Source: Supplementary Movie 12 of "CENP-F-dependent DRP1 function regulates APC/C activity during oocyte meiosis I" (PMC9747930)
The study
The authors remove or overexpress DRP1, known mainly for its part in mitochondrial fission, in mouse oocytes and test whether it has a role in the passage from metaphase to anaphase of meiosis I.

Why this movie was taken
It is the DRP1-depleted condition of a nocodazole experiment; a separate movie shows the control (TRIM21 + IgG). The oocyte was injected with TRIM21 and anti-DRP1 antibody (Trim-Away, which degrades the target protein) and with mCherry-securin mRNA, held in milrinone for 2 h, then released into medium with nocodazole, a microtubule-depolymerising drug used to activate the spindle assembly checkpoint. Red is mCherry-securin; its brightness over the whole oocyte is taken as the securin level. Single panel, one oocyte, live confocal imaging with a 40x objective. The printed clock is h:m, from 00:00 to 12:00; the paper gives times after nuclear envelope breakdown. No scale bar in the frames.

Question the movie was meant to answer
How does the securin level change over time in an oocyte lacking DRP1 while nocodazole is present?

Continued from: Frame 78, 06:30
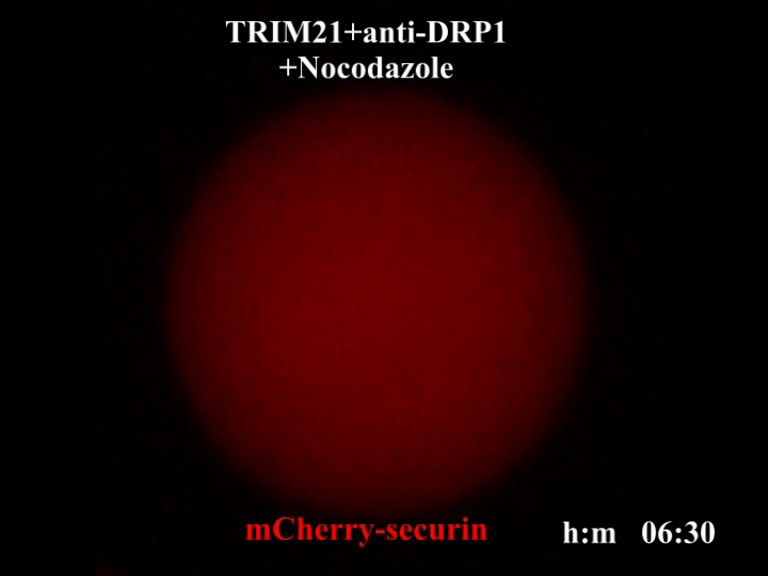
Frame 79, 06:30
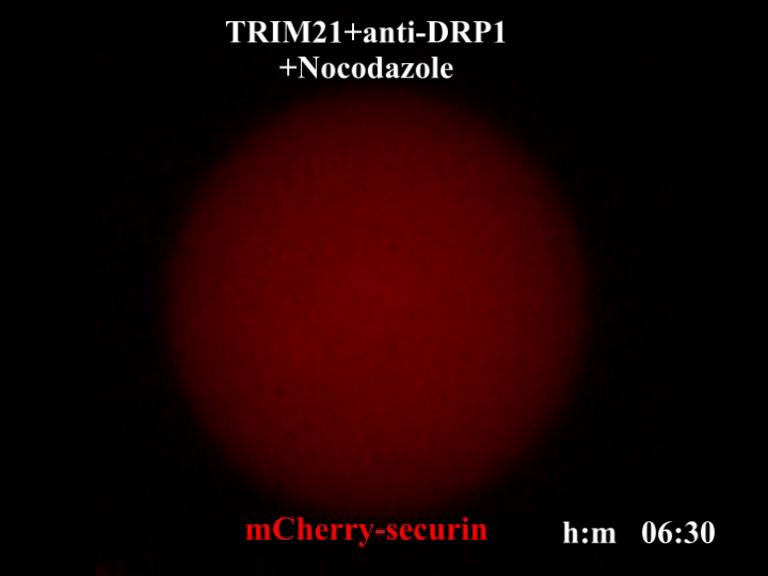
The oocyte loses more securin within the 06:30 reading. mCherry-securin drops by about 6% across the whole interior in a new exposure, the fourth consecutive fall, leaving the pool about 16% below its peak.

The loss is therefore speeding up rather than settling, which fits destruction increasingly exceeding translation. APC/C-Cdc20 becoming active despite nocodazole is the simplest explanation, although the reporter shows only the net loss, and waning translation with basal turnover could contribute. Securin stays diffuse, with no local depletion, and the oocyte remains round with no polar body visible.

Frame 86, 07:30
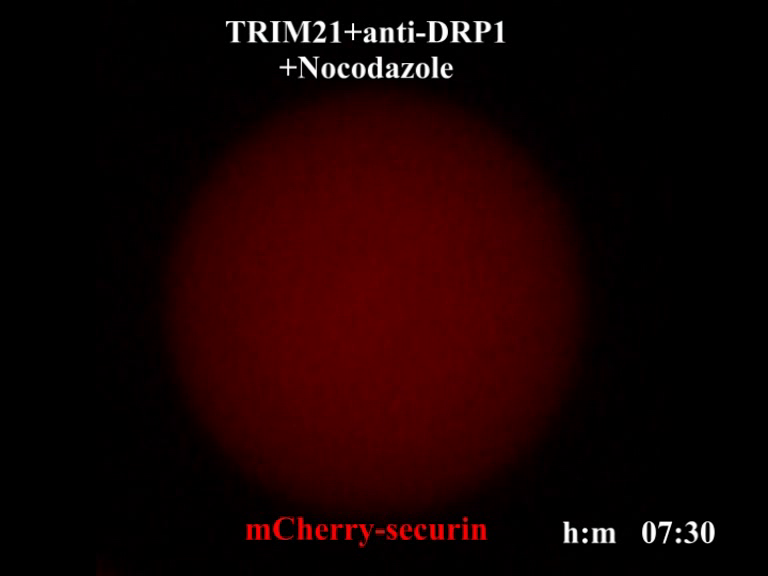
The oocyte goes on losing securin steadily. mCherry-securin dims across the whole interior during 07:00 and is lower again at 07:30, down by about 14% since the last view and 28% from its peak, with no rebound.

Destruction therefore probably exceeds translation, most simply because APC/C-Cdc20 is ubiquitinating securin for the proteasome even though nocodazole should keep kinetochores unattached. That would suggest the checkpoint is not fully restraining APC/C without DRP1, but securin not bound to separase can be turned over even while the checkpoint is active (PMC8280194), so only the control can show whether this differs from ordinary slow leakage under the drug. Fading mRNA translation with basal turnover or bleaching could contribute; the cell-wide dimming does not separate them.

The loss is gradual and most of the pool remains, so separase may still be inhibited. The oocyte stays round with no polar body visible, but without a spindle extrusion could fail even if securin were destroyed.

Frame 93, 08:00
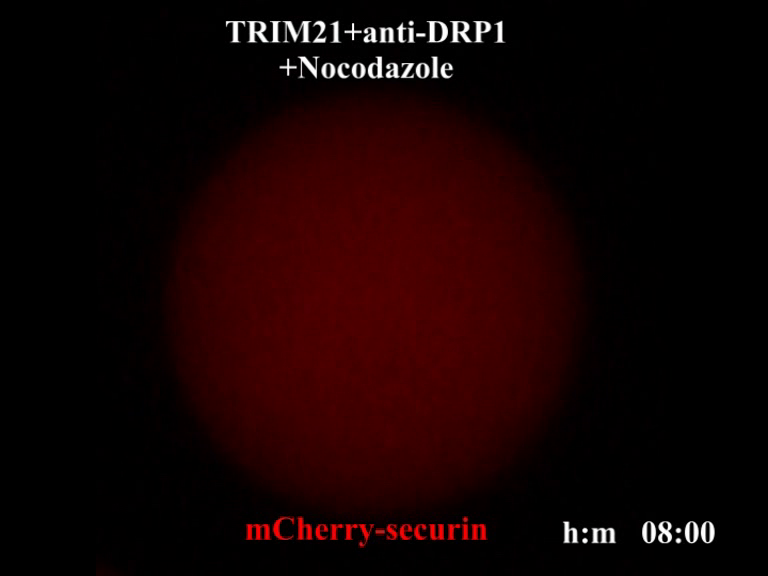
The oocyte goes on losing securin: at 08:00, mCherry-securin is about 13% dimmer across the whole interior than on reaching 07:30, and 37% below its peak. The fall has now run without interruption for about two hours, at roughly a fifth of the peak signal per hour.

Destruction therefore most likely continues to exceed translation. Bleaching alone explains this poorly, because with constant imaging and steady synthesis it would slow the rise towards a plateau rather than reverse it. Fading mRNA translation with basal turnover remains possible. The simplest reading is that APC/C-Cdc20 is active despite nocodazole, as expected if the checkpoint is weak without DRP1, though the control is needed to attribute this to DRP1.

The rim dims along with the centre, consistent with loss from one soluble pool. Appreciable securin remains, and cyclin B1-Cdk1 can also inhibit separase, so this decline does not show that separase is free. No polar body is visible.

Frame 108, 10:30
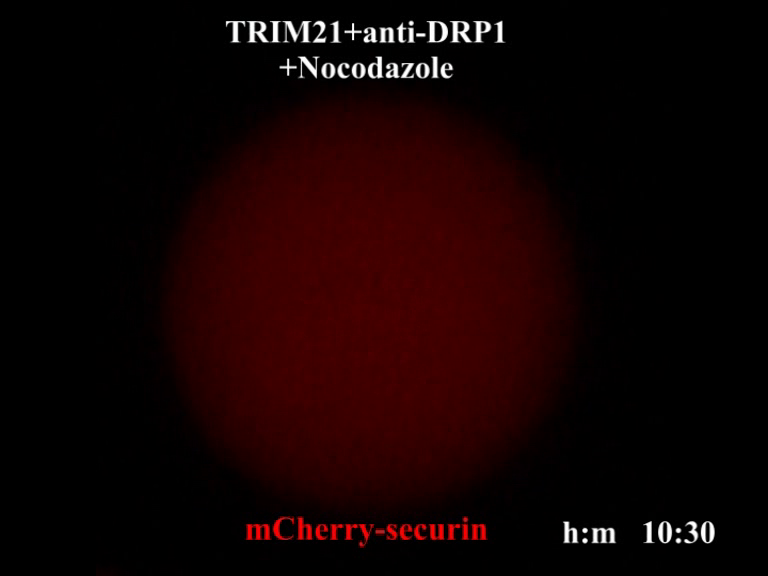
The oocyte's securin loss slows and then stops. mCherry-securin falls by a further 9% or so between 08:00 and 09:00, and from about 09:30 stays level to 10:30, at a little over half of its peak. The decline ran for about three hours without recovery, and the cell's edge stayed equally sharp through most of it, so a focus shift is a poor explanation.

The course matters for the mechanism. In unperturbed mouse oocytes, securin proteolysis takes about two to three hours once APC/C is active (PMC8358270). The duration here is similar, but a substantial pool remains at the end. That argues against a complete checkpoint collapse and suits partial APC/C activity, with some inhibition remaining or continued translation offsetting destruction. Preferential destruction of securin that is not bound to separase would also leave a residue. Waning mRNA translation with basal turnover, plus some bleaching, is still a possible contributor. Only the control can show whether DRP1 loss hastens this fall. The oocyte remains round, with no polar body visible.

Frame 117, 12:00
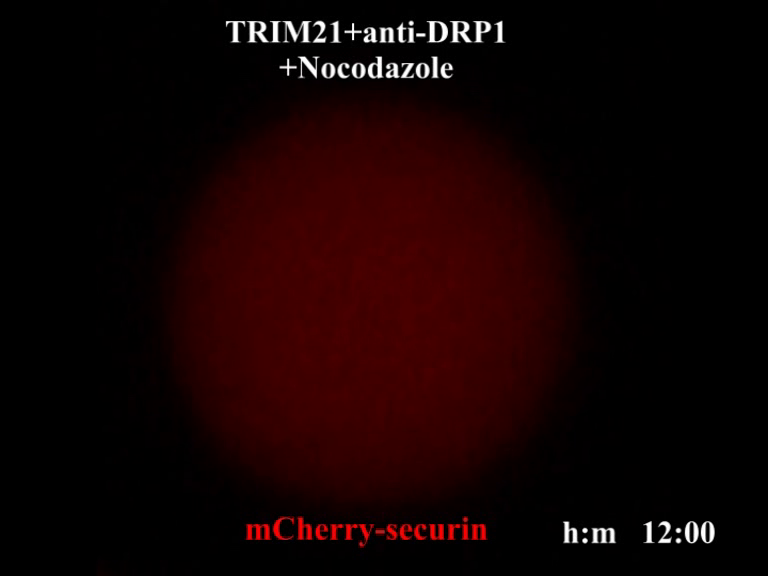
The oocyte ends the recording with its securin pool steady. From 10:30 to 12:00, mCherry-securin stays low and diffuse, within about 2% and if anything a touch brighter at the end, so the decline is over.

Synthesis and destruction are probably close to balance again, or both are weak. Partial APC/C activity offset by translation would fit, as would a checkpoint that still restrains most APC/C. Some of the remaining signal may also be autofluorescence, so the surviving securin cannot be equated with the brightness.

Over twelve hours, this oocyte roughly doubled its securin signal until about 06:00, lost about 43% of that peak over the next three hours, then held level, so most of the gain was erased. A loss this early and this large under nocodazole is compatible with a weakened checkpoint without DRP1, but doesn't show that the checkpoint failed; the control must supply the comparison. No polar body is visible, but this fluorescence view may not reveal one, so its absence says little about whether meiosis I was completed.

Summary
The oocyte's mCherry-securin level reflects translation from injected mRNA minus destruction. APC/C-Cdc20 marks securin for the proteasome, while the checkpoint, driven by kinetochores that nocodazole should leave unattached, restrains APC/C. The oocyte began with little securin and accumulated it through its cytoplasm from the first half hour. The signal was about 60% higher by 02:00, had roughly doubled by 05:30, and peaked at about 06:00. It then fell by about 43% in three hours, most steeply between 06:00 and 08:00, and stayed level from about 09:30 to 12:00. The final level resembles 00:30, so the loss erased most of the gain. Partial APC/C activity probably outpaced synthesis, although fading translation with basal turnover or bleaching could contribute. Securin remained diffuse, and no polar body appeared, though untreated oocytes in sibling movies show none clearly in this channel either. DRP1, microtubules, chromosomes and checkpoint proteins were not visible.

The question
The movie answers it for one oocyte: with DRP1 targeted for removal and nocodazole present, securin rose, peaked at about six hours, fell over about three hours and then levelled off without disappearing. The matched IgG movie differs: its securin kept rising to a broad maximum around 08:30 and had lost only about 15% by 12:00. Loss that is earlier and larger than in that oocyte fits a weakened checkpoint without DRP1. The checkpoint does not look absent, because in the sibling movie of a DRP1-targeted oocyte without nocodazole, securin began falling after about 05:00 and dropped by about three quarters, so the drug probably still restrained destruction here. These are displayed brightnesses in compressed video from single oocytes; they cannot show that DRP1 loss caused the difference or that separase was freed. That needs calibrated intensities from many oocytes.

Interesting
First, securin loss stops at a plateau, with over half the peak signal remaining at 12:00. APC/C may be only partly released, or translation may offset destruction; autofluorescence could also contribute. In mouse oocytes, securin not bound to separase can be destroyed while the checkpoint is active, and in nocodazole this normally appears as a gradual fall only from about 13 hours (PMC8280194). DRP1 loss might bring that route forward. Confidence is moderate. Blocking translation, inhibiting APC/C or the proteasome, and comparing reporters lacking the destruction box or the two phenylalanines used by the early route would separate these.

Second, the decline starts near when unperturbed mouse oocytes begin securin destruction, about six hours after nuclear envelope breakdown (PMC8280194). A meiotic timer such as rising Cdk1 activity or the switch from Cdh1 to Cdc20 might set APC/C onset even when the checkpoint is weak. This is a low-confidence guess from one cell. Checkpoint inhibition with Mps1 inhibitor, alongside cyclin B1 and Cdk1 reporters, could test whether onset shifts.

Third, the oocyte's fluorescent outline narrows by about 8% in radius over the movie, through both the rise and the fall of securin. The IgG oocyte in nocodazole narrows by about 6% and untreated oocytes by a similar amount, so this is not specific to DRP1 loss. A real volume change or slow focus drift are both possible; confidence is low. Brightfield z-stacks with a membrane marker would resolve it.

